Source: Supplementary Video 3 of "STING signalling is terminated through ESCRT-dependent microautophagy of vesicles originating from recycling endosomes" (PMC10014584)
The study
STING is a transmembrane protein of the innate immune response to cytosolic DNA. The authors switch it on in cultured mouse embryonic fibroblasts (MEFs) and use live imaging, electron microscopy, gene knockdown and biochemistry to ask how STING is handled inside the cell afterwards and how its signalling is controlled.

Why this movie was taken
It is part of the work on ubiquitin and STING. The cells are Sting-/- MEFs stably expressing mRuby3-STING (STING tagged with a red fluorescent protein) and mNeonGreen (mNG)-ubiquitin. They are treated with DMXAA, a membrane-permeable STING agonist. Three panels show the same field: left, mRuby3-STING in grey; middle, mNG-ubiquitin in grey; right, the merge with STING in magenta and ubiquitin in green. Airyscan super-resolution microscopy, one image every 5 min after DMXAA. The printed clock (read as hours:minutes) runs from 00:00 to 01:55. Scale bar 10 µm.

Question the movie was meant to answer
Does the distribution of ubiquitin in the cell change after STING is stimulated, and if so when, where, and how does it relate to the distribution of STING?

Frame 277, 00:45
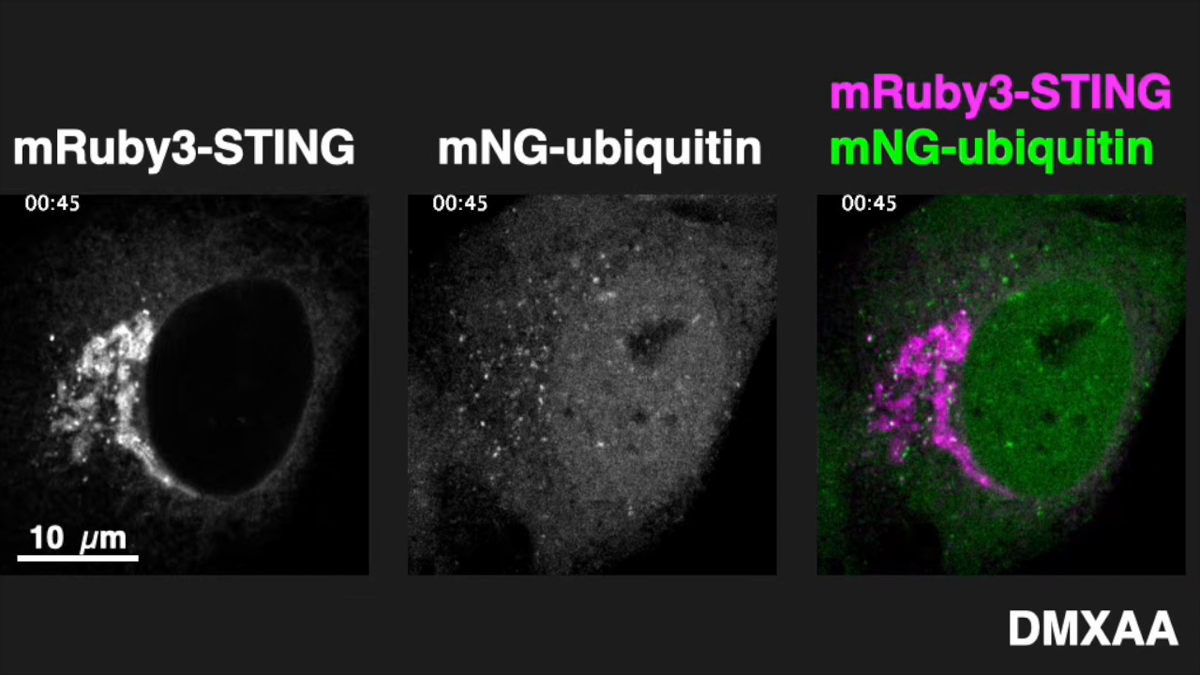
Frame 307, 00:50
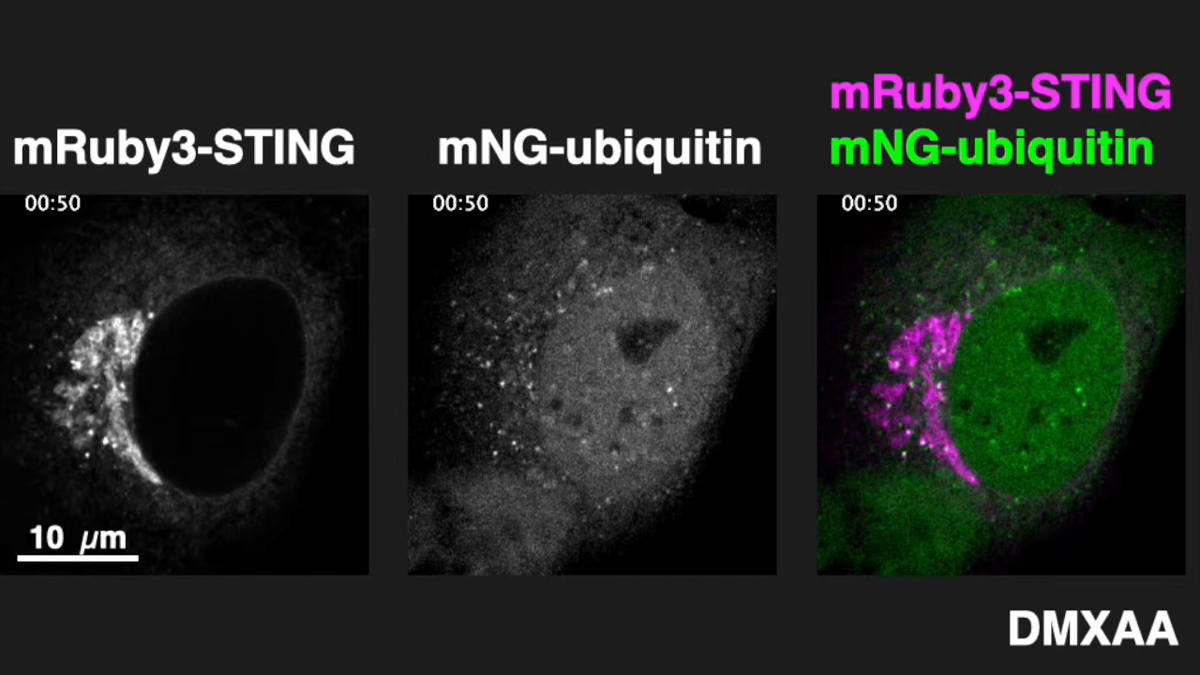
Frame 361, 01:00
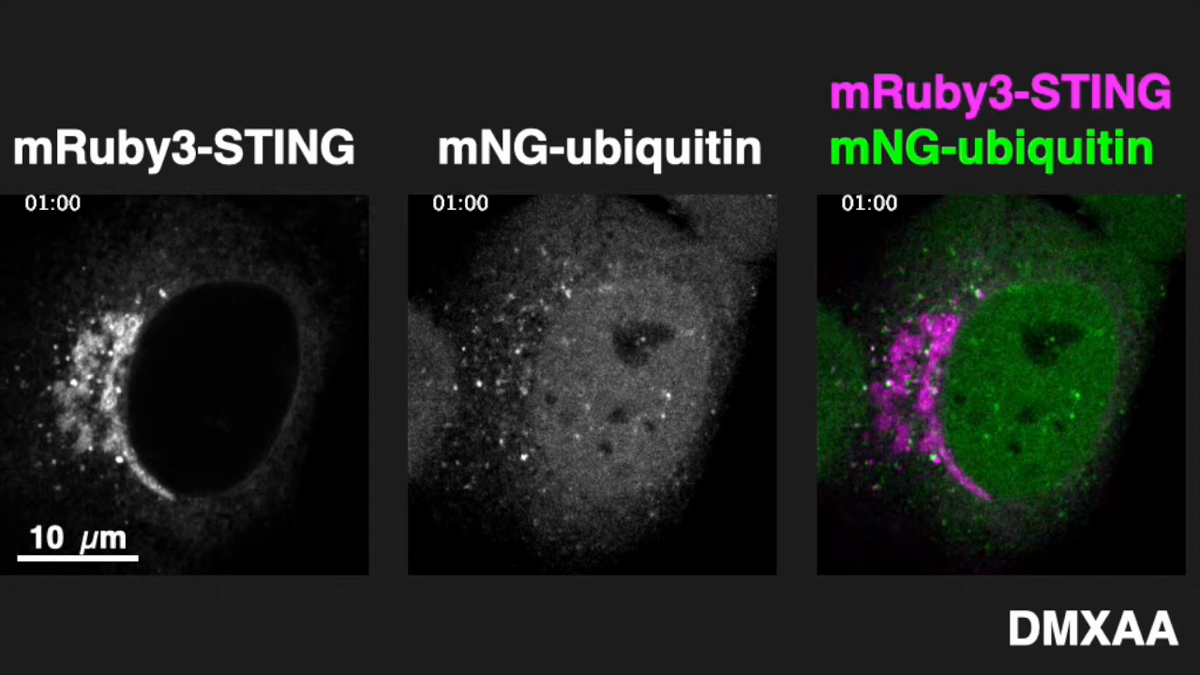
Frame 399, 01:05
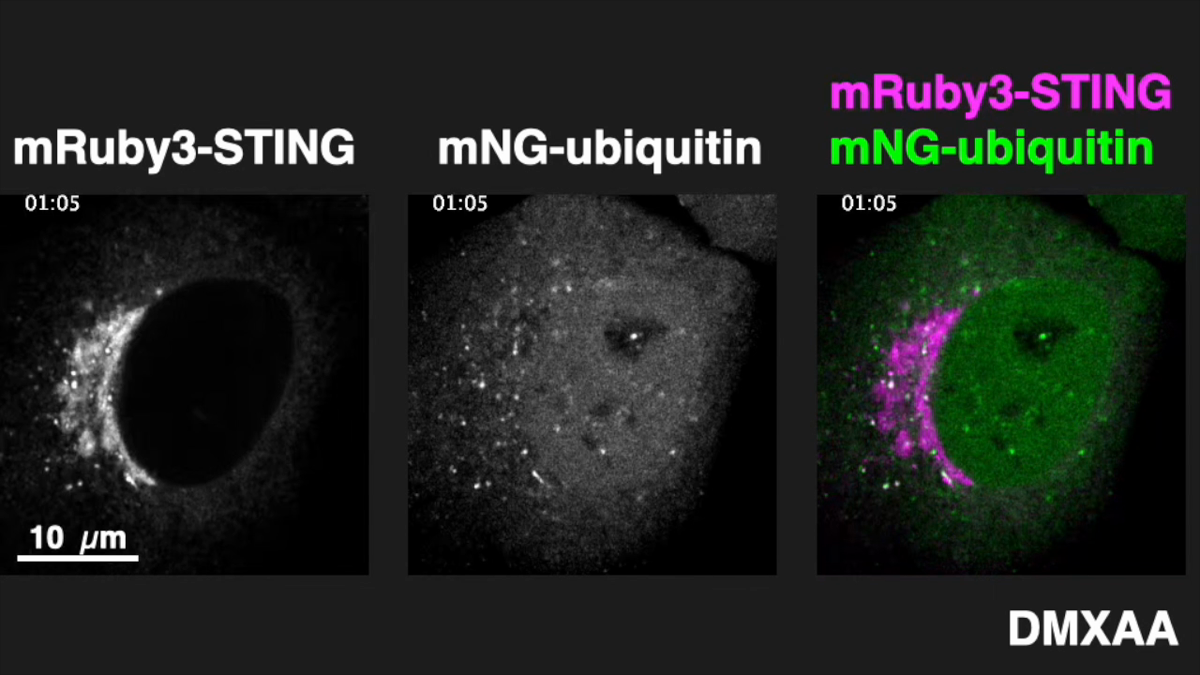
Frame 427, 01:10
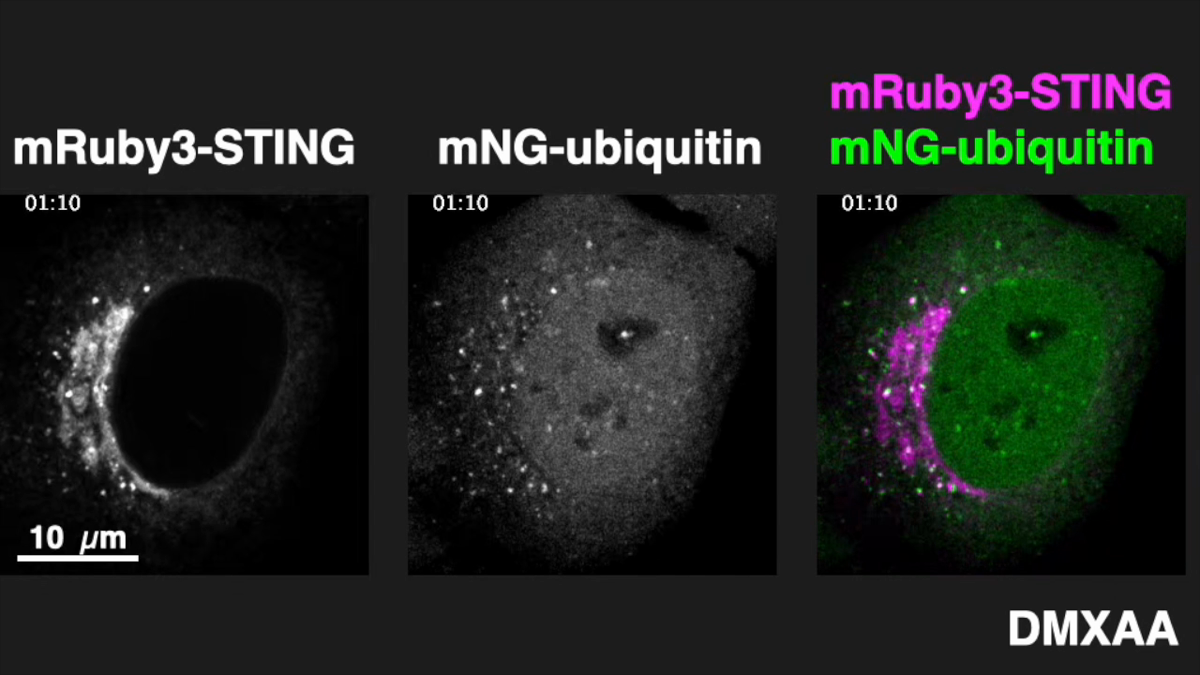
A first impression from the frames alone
Double-positive bodies shift from within the STING compartment to its outer border. In the frames, the first clear STING-ubiquitin bodies at 00:45-00:55 lie along the inner ribbon, within the outer clumps and, at 00:55, in a loose line in the gap between ribbon and clumps. From about 01:25, and most clearly at 01:40-01:55, the brightest ones line the outside of a thin STING crescent. Inference: ubiquitin may first collect on membranes interleaved with the Golgi, and the outer STING clumps may be consumed into the bodies that later lie where the clumps were. Alternatively, the Golgi may flatten toward the nucleus and leave stationary endosomes outside. The two explanations differ in whether STING-bearing membrane is converted or merely moves.

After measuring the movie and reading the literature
Brightest ubiquitin-STING bodies end outside the STING mass
In one activated mouse cell the brightest ubiquitin spots are split between the inside and outside of the main STING mass for the first hour and a half, then lie almost all outside it, as would be expected if STING has moved on from the Golgi to recycling endosomes.

First, the limits. This is one cell in one plane every 5 min, with no organelle marker. Whether STING membrane is converted into bodies or merely moves cannot be tested here, nor can the bodies' identity. The paper's other two movies have no ubiquitin.

After DMXAA, STING gathers beside the nucleus as an inner ribbon and outer clumps. The first reader saw double-positive bodies start within this mass and end at its outer border. The ending is present: among the ten brightest ubiquitin bodies per frame, 12 of 30 are inside the dense STING mask at 45-55 min, 28 of 60 at 60-85 min, and 3 of 40 at 100-115 min. Nearly all late ones carry some local STING contrast (39 of 40), though only 20 of 40 pass a strict peak match. The start is overstated: most of the brightest bodies, and 13 of 29 strictly paired bodies, are already outside at 45-55 min, and the inside share hardly exceeds chance. With a loose mask the late change of the brightest bodies disappears, so 'outside' means beyond the dense core, often on its dim fringe.

The compartment itself changes shape: thickness halves, it lengthens along the nucleus, and it loses little area. Does this flattening alone strand the bodies? For the brightest ones, no: scored against a fixed early mask, their inside share still falls from 0.36 to 0.14. For strictly paired bodies, edge retreat explains about half, and their distance from the nucleus has no trend. Nor is there one clean step: the brightest STING puncta leave the core earlier and more gradually than ubiquitin bodies do.

Consumption of clumps is weakly supported at best. Bodies at 70-85 min favour former STING territory modestly, but late ones do not, and punctate STING outside gains far less than the compartment loses, a loss that parallels ER fading.

The paper supplies likely identities, in fixed cells: at 120 min ubiquitin bodies lie beside GM130 and correlate with Rab11, and its text places ubiquitin recruitment at 95 min on recycling endosomes. Fig. 7b shows this cell's outer bodies; 7c counts them without position. Live macrophage imaging already shows STING leaving the Golgi in vesicles. In the TfnR movie the compartment also thins, but the brightest STING puncta mostly stay inside, so no general border rule follows.

Verdict: a partly right description of one cell, most simply ordinary Golgi-to-endosome exit plus compartment flattening. Live GM130/TGN and Rab11 markers would be needed to say more.

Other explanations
1. Outer clumps consumed or converted into bodies (about 20%). For: the clumps vanish; bodies at 70-85 min do sit where STING lay at 40-55 min more than the angle-shuffled null (0.47 versus 0.37 loose, 0.33 versus 0.26 dense). Against: late bodies do not (0.36 versus 0.32; 0.25 versus 0.23); compartment STING falls 969 to 570 (thousand display units) alongside ER signal, 13 to 7 (integer grey levels, so coarse), while punctate STING outside gains only 35 to 66. Not excluded for a minority.
2. Flattening alone leaves stationary bodies outside (about 10%). For: no radial trend of paired bodies; about half of their change is explained by edge retreat. Against: the brightest bodies shift even against a fixed mask.
3. Threshold, projection or brightness-selection effect (about 15%). For: absent with the loose mask, one plane, one cell, small counts. Against: holds at 50% and 70% masks and for the top 10 and top 20 (p 0.004-0.007); steady nuclear area.
Linking at 5 min within 0.5 µm is 0.06-0.38 against 0.09-0.20 by chance: too weak to decide.

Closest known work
Nearest: PMC10014584 (source, opened in passages and figures): same cell, GM130-negative and Rab11-positive endpoint. What is left as new is only the one-cell time course of position relative to the STING mass, and its flattening.
PMC10267698 (opened in passages): live macrophages, STING vesicles leaving the Golgi about 30 min after DMXAA; STING/Ub/HRS colocalisation. Same direction; no live ubiquitin position series found in what I read.
PMC10784591 (opened in passages): STING clusters at TGN, then TfnR/Rab11 colocalisation rises at 120-360 min; no ubiquitin geometry found.
PMC9605868 (opened in passages): AP-1/clathrin export of STING from TGN.
PMC11567898 (opened in passages): ARF1 compartments mature into recycling endosomes; not STING.
PMC10592814, PMC12190477 (opened in passages): STING-induced ubiquitin/LC3B foci near the Golgi in HeLa cells, clustering perinuclearly, unlike the outward arrangement here.

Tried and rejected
Local STING contrast as the double-positive test (it also ended in an error after its table) gave a larger fall, about 0.7-0.9 to 0.3-0.4, but textured STING inside the compartment makes most inside spots count; replaced by peak-to-peak pairing with a shifted null. Otsu masks before 20 min include ER, not used. My first draft claimed a clean two-step sequence; the STING-puncta count and the paired-body counterfactual do not support that strength, so it is withdrawn. A check failed and was rerun as a check. Positive control: the angle test detects early bodies on their own mask (0.48 versus 0.33).

